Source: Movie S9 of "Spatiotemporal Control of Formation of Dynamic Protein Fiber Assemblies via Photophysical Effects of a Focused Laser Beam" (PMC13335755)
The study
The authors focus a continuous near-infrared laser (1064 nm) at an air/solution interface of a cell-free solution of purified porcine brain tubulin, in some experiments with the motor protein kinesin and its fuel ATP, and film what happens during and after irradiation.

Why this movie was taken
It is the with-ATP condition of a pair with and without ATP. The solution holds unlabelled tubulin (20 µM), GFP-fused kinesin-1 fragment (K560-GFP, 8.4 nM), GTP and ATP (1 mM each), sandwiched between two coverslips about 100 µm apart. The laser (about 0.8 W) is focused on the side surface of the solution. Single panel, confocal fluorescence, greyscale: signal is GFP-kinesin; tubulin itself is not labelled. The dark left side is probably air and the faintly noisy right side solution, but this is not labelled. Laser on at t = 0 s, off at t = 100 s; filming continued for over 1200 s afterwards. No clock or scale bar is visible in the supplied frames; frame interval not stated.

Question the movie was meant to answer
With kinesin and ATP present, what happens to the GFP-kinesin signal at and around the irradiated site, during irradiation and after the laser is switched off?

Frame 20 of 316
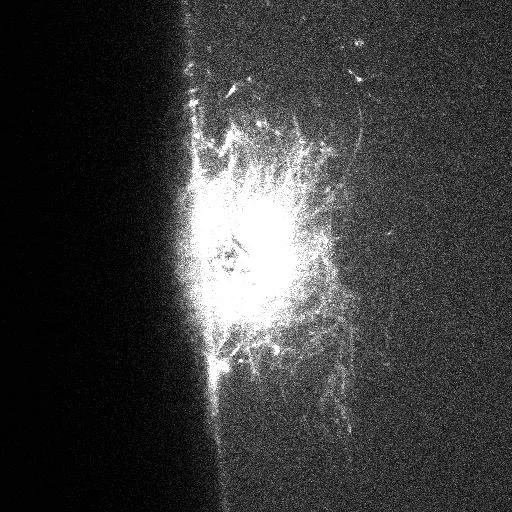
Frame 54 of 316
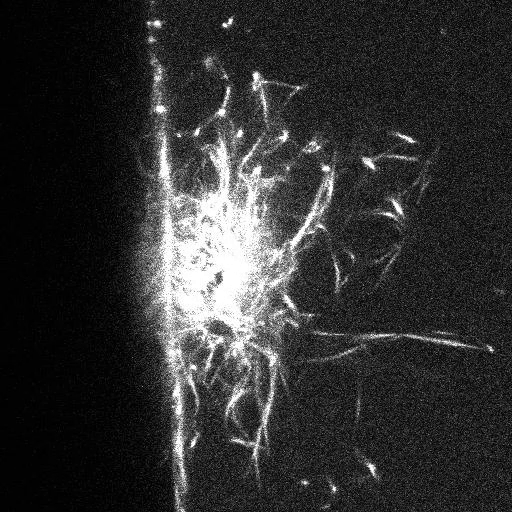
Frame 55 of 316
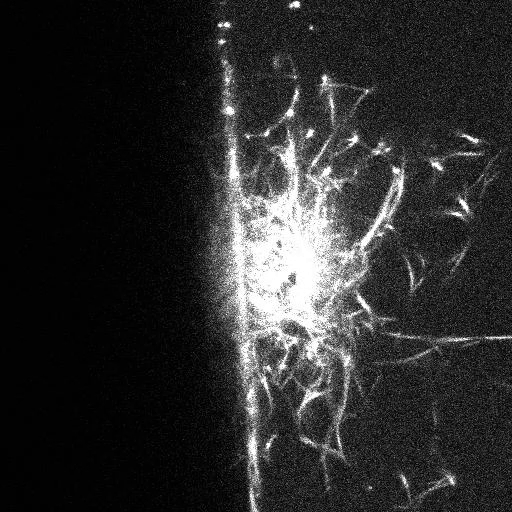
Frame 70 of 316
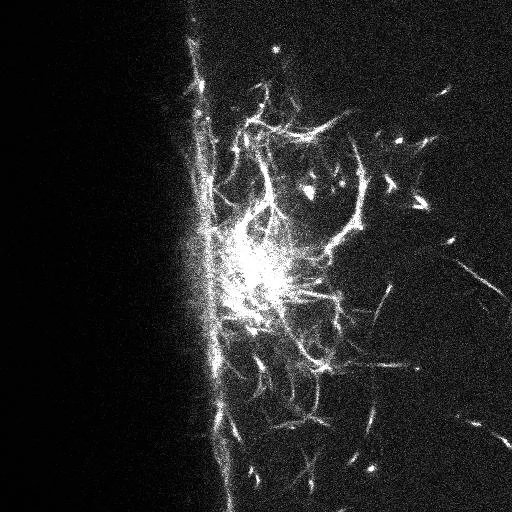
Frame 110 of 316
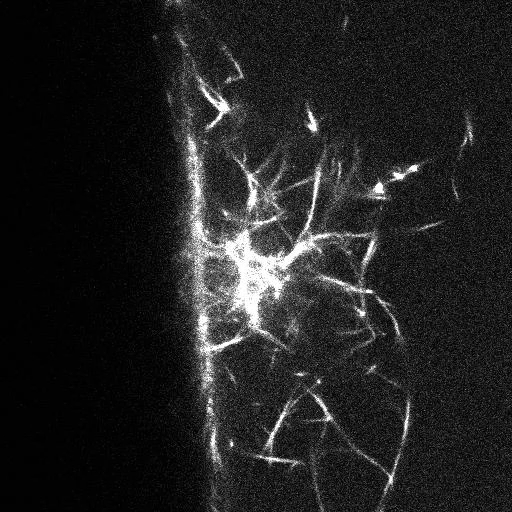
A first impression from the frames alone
Thick bundling and linking occur with a motor that has no dedicated second microtubule-binding site, so an unknown crosslinker may have been made by the laser. Seen: a brush of fine strands becomes fewer, thicker, joined bundles, although part of the thinning may be a change of depth. Established: truncated dimeric K560 is not known as a dedicated crosslinker, and networks driven by kinesin-1 usually use clustered motors. Inference: local heating or crowding at the interface may have produced motor oligomers or partly denatured motors that grip two microtubules, so the laser would create the crosslinker as well as the filaments. Crowding, glass-bound motors and passive bundling are alternatives.

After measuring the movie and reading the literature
Kinesin-driven microtubule bundling; laser-made linker remains untested
With its fuel present, a shortened kinesin accompanies the joining of laser-grown microtubule strands into thicker bundles, but nothing in these movies tests whether the laser made the glue that holds them.

The decisive tests are missing: nobody added untouched kinesin after irradiation, irradiated the motor alone, or measured its oligomers. So the proposal that the laser made the crosslinker is untested, and these movies cannot test it.

What can be seen is narrower than the first reader wrote. When a focused infrared beam grows microtubules at the edge of a tubulin drop, and kinesin has ATP, neighbouring strands beside the core can close like a zip. In the one event measured, peaks across the strands fall from 1.7 per row at frame 54 to 1.0 at 59-65 and outer width from 16 to 9-10 pixels, without a depth jump over frames 55-65. Signal in that window also falls by about a fifth, so not everything stays in view.

Across the network, the window 54-110 gives no general thickening: median width is 4.5 pixels at both ends, and median signal per cross-section is 355 at both. The top tenth rises from 774 to 869. Strength per strand does rise earlier, frames 34-54. Strands do not become fewer by length density or branching, although separate pieces fall from 41 to 28. Much of the brush's apparent loss comes and goes with stage and depth: the core returns after frames 150-152.

Thick bundles are seen in 3 of 3 ATP movies, counting this one, and in 0 of 2 without ATP, one of those blurred. Laser and kinesin were present in all five. Fuel therefore goes with bundling, but linkers could exist without fuel and go unused, because strands then scarcely meet.

The source paper already reports thicker bundles with ATP and attributes them to kinesin on aligned microtubules; its Figures 3-5 show the contrast. It does not ask what grips two filaments. That question is fair: uncoupled kinesin-1 dimers in the nearest paper opened walk without organising microtubules, yet bundles appear there too after hours. Related bundles use added streptavidin clusters and PEG.

The source concedes partial denaturation at the focus and amorphous material in its micrographs. A heat- or interface-made linker is thus possible, as are pre-existing oligomers, motors held on untreated glass or in the bright film at the air edge, and weak attraction among dense filaments. I favour motor-driven encounter with a grip not specific to the laser, about 0.65; laser-made motor linkers about 0.1. Equal bundling after adding untouched K560 and ATP to irradiated tubulin would dispose of the latter.

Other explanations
1. Laser-made motor oligomers or partly denatured motors (first reader): about 0.12. For: paper estimates about 20 K/W heating, so about 309 K at 0.8 W (my inference from its 313 K at 1 W), concedes partial denaturation at the focus, and describes amorphous material in TEM; uncoupled K401 dimers do not organise microtubules. Against: stated temperature is below tubulin denaturation; motors stay active; K560 state never measured. The no-ATP movies cannot decide, because strands there hardly move together.
2. Denatured tubulin or interface film as passive glue, laser-made but not motor: about 0.1. For: amorphous objects in TEM text. Against: not shown to lie in bundles.
3. Purely passive coalescence: about 0.05 alone. Against: not seen through frame 311 of S8; no polymer crowder listed. Could still be the grip.
4. Glass- or interface-held motors: plausible part of the preferred reading. For: untreated glass in the side-view chamber and edge line. Against: height of the imaged plane unknown.
5. Depth or stage change: explains much of the core's apparent loss and may contribute to lost signal in the zipper window; does not explain the closing gap at 55-60. About 0.08 that it explains the reader's main impression without real bundling, given the paper's own reports of bundling.

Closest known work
Nearest outside paper opened: PMC10014072, K401 kinesin-1 with light-dimerising tags. It states that without light motor dimers walk but do not organise microtubules. Same: tail-less kinesin-1 dimer, light-triggered network. Differs: engineered coupler, about 250 nM motor, preformed microtubules, pluronic. It also reports bundling in dark regions after several hours, which weakens the claim that a new linker is required.
PMC13335755 (source, opened): already reports the ATP-dependent bundling.
PMC9730755 (opened in passages): K401-streptavidin clusters crosslink and slide; PEG holds bundles. Differs: both linker and crowder added.
Abstract only: PMC11268426 (kinesin-14 bundles, depletion), PMC6037785 (HSET-tubulin clusters drive asters), PMC4736040 (kinesin heavy chain and microtubule sliding in cells).
Left as new: only the untested question of what grips two filaments here. No paper on laser-generated kinesin crosslinkers was found in 10 searches of titles and abstracts, which cannot exclude one.

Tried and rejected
Network thinning as proof of bundling: rejected, density and branching do not fall and core area recovers after 150-152. Mean width and median cross-section signal as proof of thickening in 54-110: no net change. The large early drop in window width (85 to 16 px): not used, since another strand leaves the window. No-ATP movie as evidence against any crosslinker: rejected. Quantitative S8-S9 comparison: not used, as thresholds and masking differed and printed S8 values were cut off. First width script failed on a library argument.

